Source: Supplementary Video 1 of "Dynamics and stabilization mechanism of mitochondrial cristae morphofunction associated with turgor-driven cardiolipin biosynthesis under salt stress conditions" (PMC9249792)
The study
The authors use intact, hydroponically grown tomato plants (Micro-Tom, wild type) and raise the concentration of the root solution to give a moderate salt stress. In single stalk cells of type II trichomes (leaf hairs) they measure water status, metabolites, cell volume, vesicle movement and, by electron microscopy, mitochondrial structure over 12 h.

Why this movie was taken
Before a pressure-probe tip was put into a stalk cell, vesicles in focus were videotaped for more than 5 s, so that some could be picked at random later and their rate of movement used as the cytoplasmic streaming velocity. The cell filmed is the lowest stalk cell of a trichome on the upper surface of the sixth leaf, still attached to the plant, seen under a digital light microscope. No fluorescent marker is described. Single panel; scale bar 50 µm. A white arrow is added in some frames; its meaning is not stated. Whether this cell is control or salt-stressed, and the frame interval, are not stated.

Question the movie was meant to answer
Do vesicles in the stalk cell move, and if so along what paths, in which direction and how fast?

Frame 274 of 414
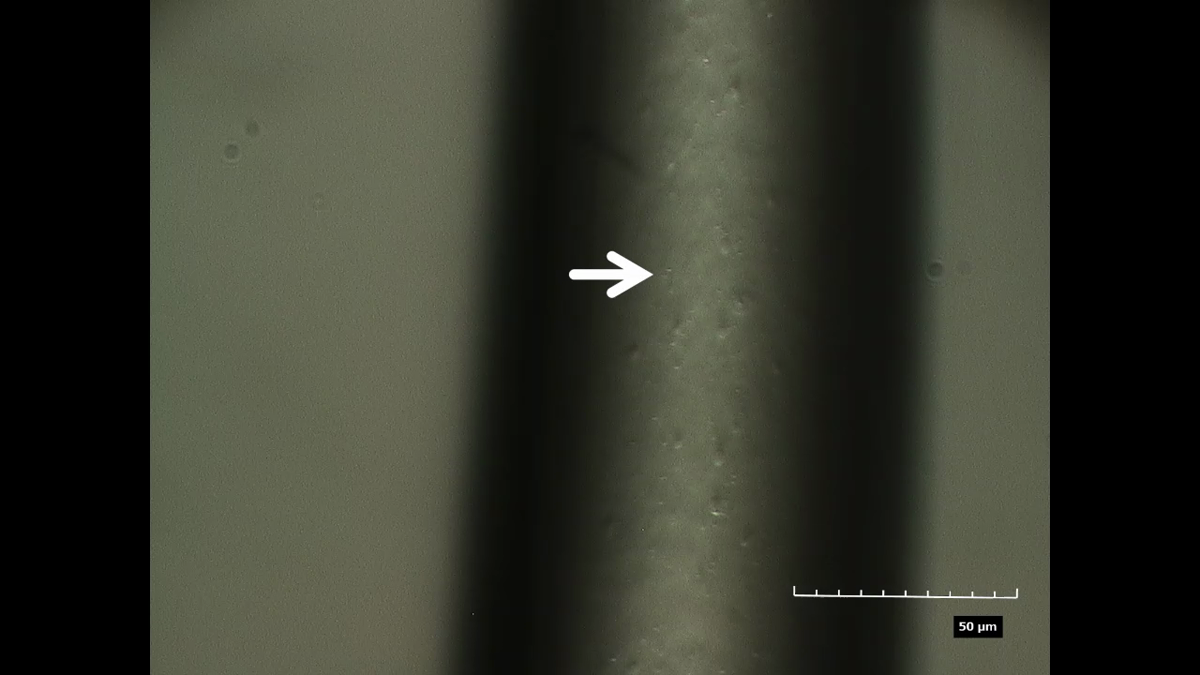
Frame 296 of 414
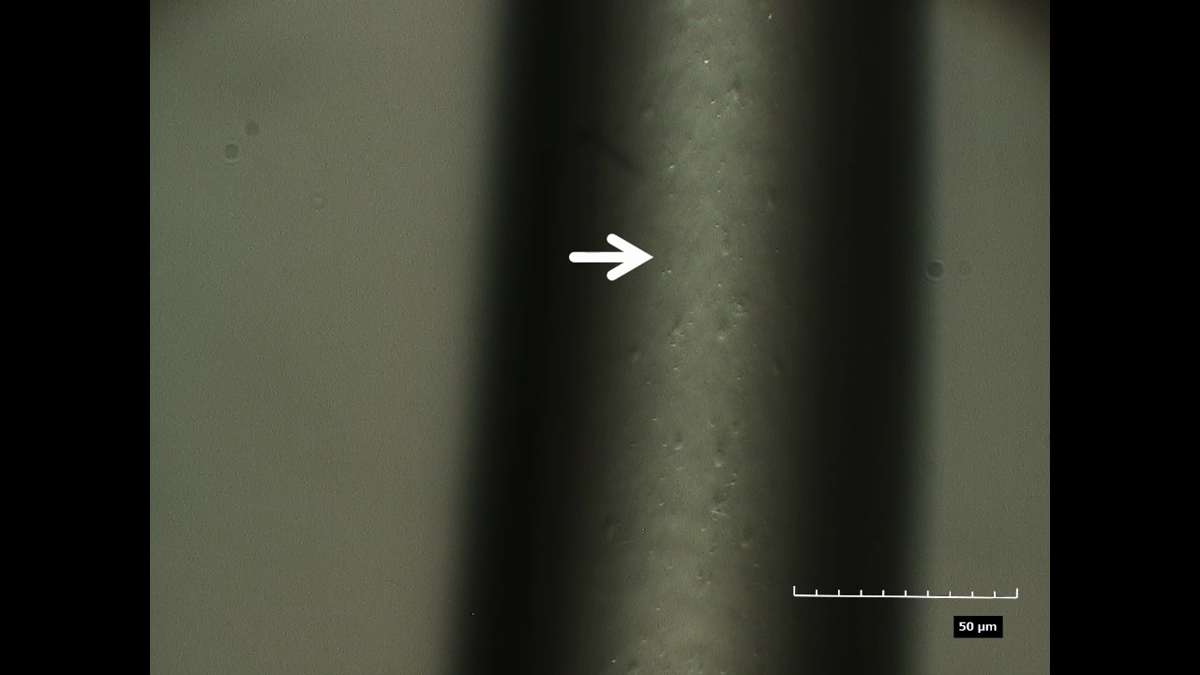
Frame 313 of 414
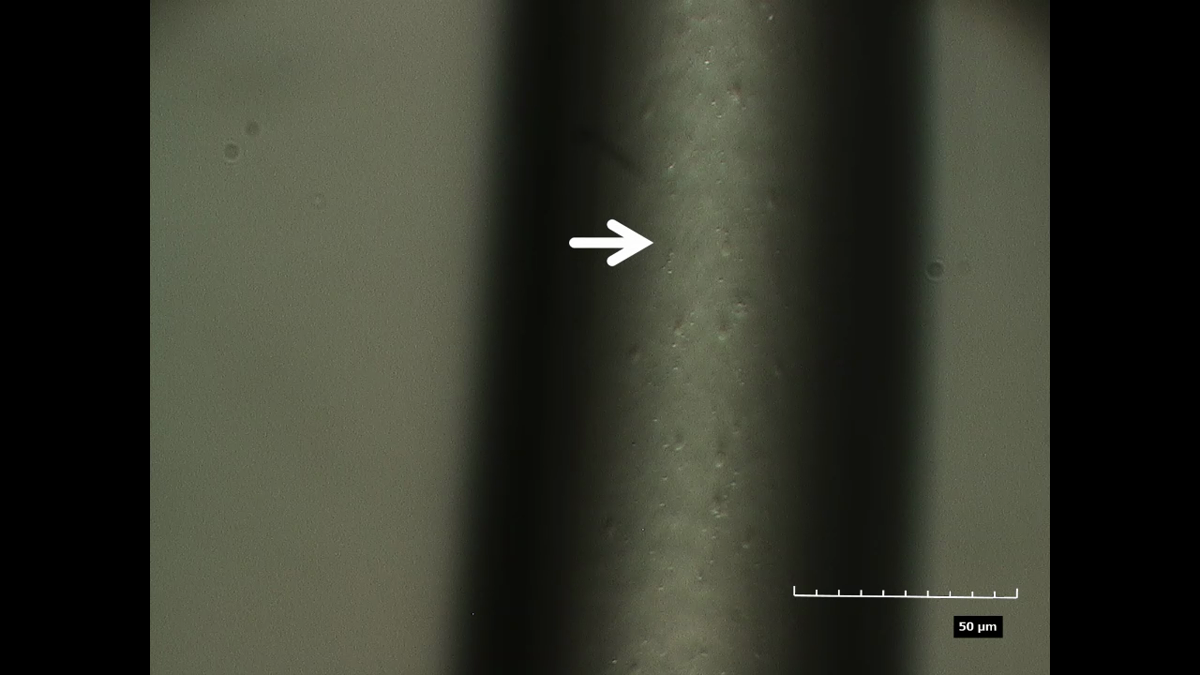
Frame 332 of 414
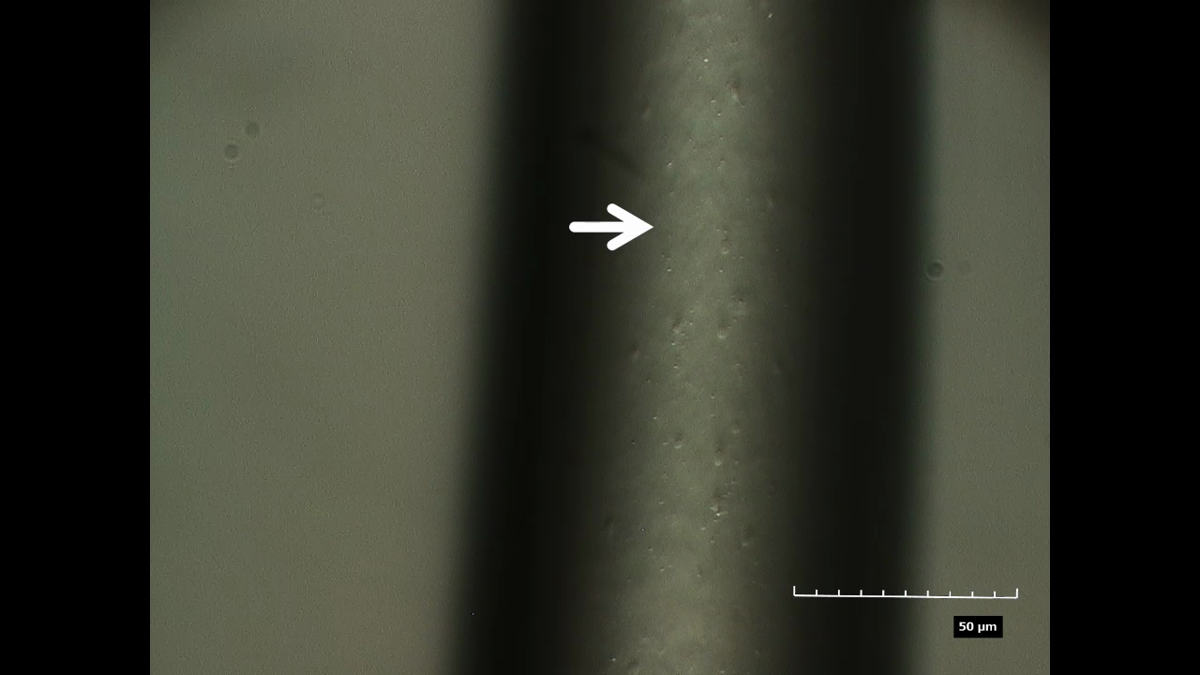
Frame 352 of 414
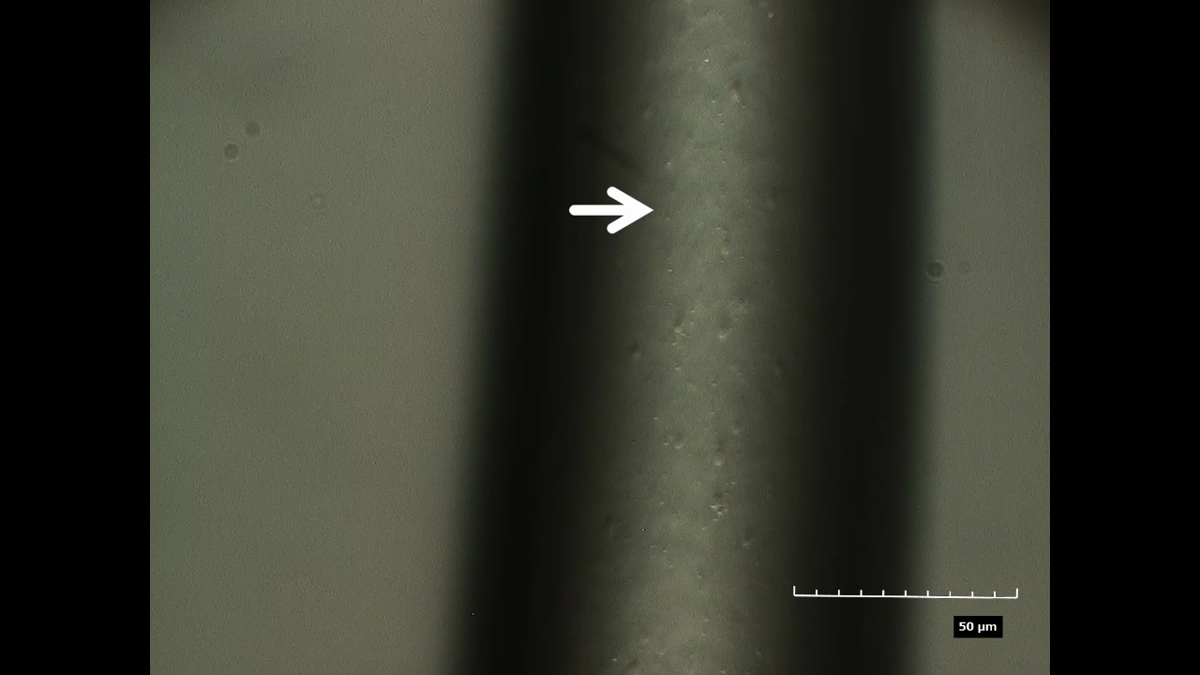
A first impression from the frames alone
Vesicles from one file run, halt and creep within a few micrometres of each other. Seen: the vesicle the arrow first marks nearly halts about 2 µm to the side of the bright speck. A brighter follower reaches the speck, emerges beyond it and runs on for up to about 20 µm (its last stretch faint) at about 0.2 µm per frame. A third vesicle settles just past the speck. Inference: a uniform cytosolic current or a cell-wide change in energy cannot easily give three fates in one small area. Motor engagement, tethering or track choice for each vesicle is more likely. A velocity taken from moving vesicles alone would then miss changes in stop frequency, which salt or mitochondrial change could alter separately from run speed.

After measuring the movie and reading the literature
Neighbouring vesicles run, stop and creep independently
In one living tomato leaf-hair cell, small particles travelling along the same line behave differently at almost the same place and time: one stops and later moves on, one runs past it and one settles to a creep, while the movie's pointer arrow glides on after the particle it had accompanied has stopped.

What cannot be tested comes first. Nothing is labelled, there is one focal plane, no clock, one cell of unknown treatment and no second movie. Cause and any salt effect are therefore open.

What is seen is clear. The movie shows small particles moving up a tomato leaf-hair cell. After the title card and the repeated or blended frames are discarded and cell drift is removed, the fixed bright speck is still to about a quarter of a pixel. The leading particle runs at 0.20 µm per frame, then stands still (0.000±0.005) for at least 20 frames about 1.4 µm from the speck. It is not stuck for good: it restarts at 0.14 and slows to a creep of 0.02. While it stands still, a follower comes up at 0.23, merges with the speck's image and runs on at about 0.2. A third particle becomes visible just beyond and settles; a fourth later passes without stopping. The third particle's arrival is never seen, so identities may be exchanged in the merge. One particle still runs while a neighbour stands still. A second event, in the right-hand file, shows a long halt, a departure, then one runner and one creeper from nearly one point. Automatic tracking of the whole cell found 42 running tracks and 11 with both states, against 0-1 false long runs in shuffled frames, but those 11 were not checked singly.

In these 2 events a uniform current or cell-wide energy change cannot be the only cause. Motor engagement, tethering and track choice remain undistinguished. Fast and slow lanes of cytoplasm are not excluded: the leading particle shifts sideways as it stops, and its image is wider, though no dimmer, during the halt.

The arrow stays within 1 µm of the leading particle until it stops, then glides on at nearly the same speed, 1.2-2.9 µm ahead of the follower. It cannot be read as that vesicle's track. Whether published velocities were made this way is unknown.

In the text passages and figures examined, the source paper gives only a mean velocity of travelling vesicles, about 4.5 µm/s and unchanged by salt. Stop-and-go movement of individual plant organelles is well established: root-hair mitochondria stop and restart with their actin filament, and tobacco organelles have been scored by run and pause with the same conclusion. This is a known behaviour in another cell type. Its use is as a caution: an unchanged run speed does not by itself show unchanged transport.

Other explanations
1. Fast and slow lanes of flowing cytoplasm at another depth or side position, particles being carried passively: about 18%. For: V1's sideways shift and its wider image while halted. Against: V3 creeps within 1-3 px of V2's line and V4 passes it about 2-3 px to the side; the right-file pair shares x within 1-2 px. Depth cannot be tested.
2. The bright speck as an obstacle: about 5%. For: V1 stops and V3 appears beside it. Against: V2 and V4 pass, V3 settles 2.5-3.3 µm beyond, and the right-file halt is elsewhere.
3. Identity swap between V2 and V3 in the merge (frames 293-303): about 25%, as a question of labels rather than an alternative cause. Merged flux at frame 299 (342) is about speck (165) plus V2 (150), so no third bright particle is needed, but flux is too noisy to show a split. V1 stays separately resolved almost throughout, touching the speck's image at frame 303. A swap would leave one runner and one slow particle.
4. Drift, repeated frames or compression: under 2%. The speck is still after correction, and shuffled frames give 0-1 false runs against dozens of real ones.
5. A uniform current or cell-wide energy change as the sole cause: excluded for these 2 events by simultaneous opposite behaviour.

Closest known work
NEAREST: PMC13680970 (opened, passages), tobacco leaf epidermis: organelle tracks split into runs and pauses, only 2-7% of time in linear motion, said not to be indiscriminate streaming; anchoring lengthens pauses. Same inference and the same metrics the first reader proposed. Different: labelled organelles, many cells, another species and cell type.
PMC2694364 (opened, passages): root-hair mitochondria run, wiggle, pause or are immobile; arrest and restart coincide with the actin filament detaching or approaching.
PMC4591342 (opened, passages): saltatory organelle movement, and whether it reflects direct myosin binding or entry into local streams (our rival 1).
PMC13012880 (opened, passages): heterogeneous motility in one cell supports motors on each organelle type; mentions rapid movement in trichomes.
PMC5853478 (opened, passages): physical ER-Golgi tethering; cites Nebenführ 1999 on stop-and-go Golgi (PMC59480, tried at a check, not available, title only).
LEFT AS NEW: only the cell type (tomato type II trichome stalk cell; not found in searches 18, 19, 22) and the mismatch between this movie's arrow and the vesicle.

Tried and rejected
Drift, repeated and blended frames as causes: rejected. V3 as a visible third arrival: not found in every-frame views 284-332. Brightness proof of a V2/V3 split: too noisy. Focus test by spot width: inconclusive, leaning slightly against a purely in-plane halt. Moving fraction from automatic tracks: rejected, because fixed surface marks cannot be told from stopped vesicles. V1's restart as V2 passes: 1 event, not testable. Speeds in µm/s and control versus salt: no frame rate, no treatment label, no second movie.

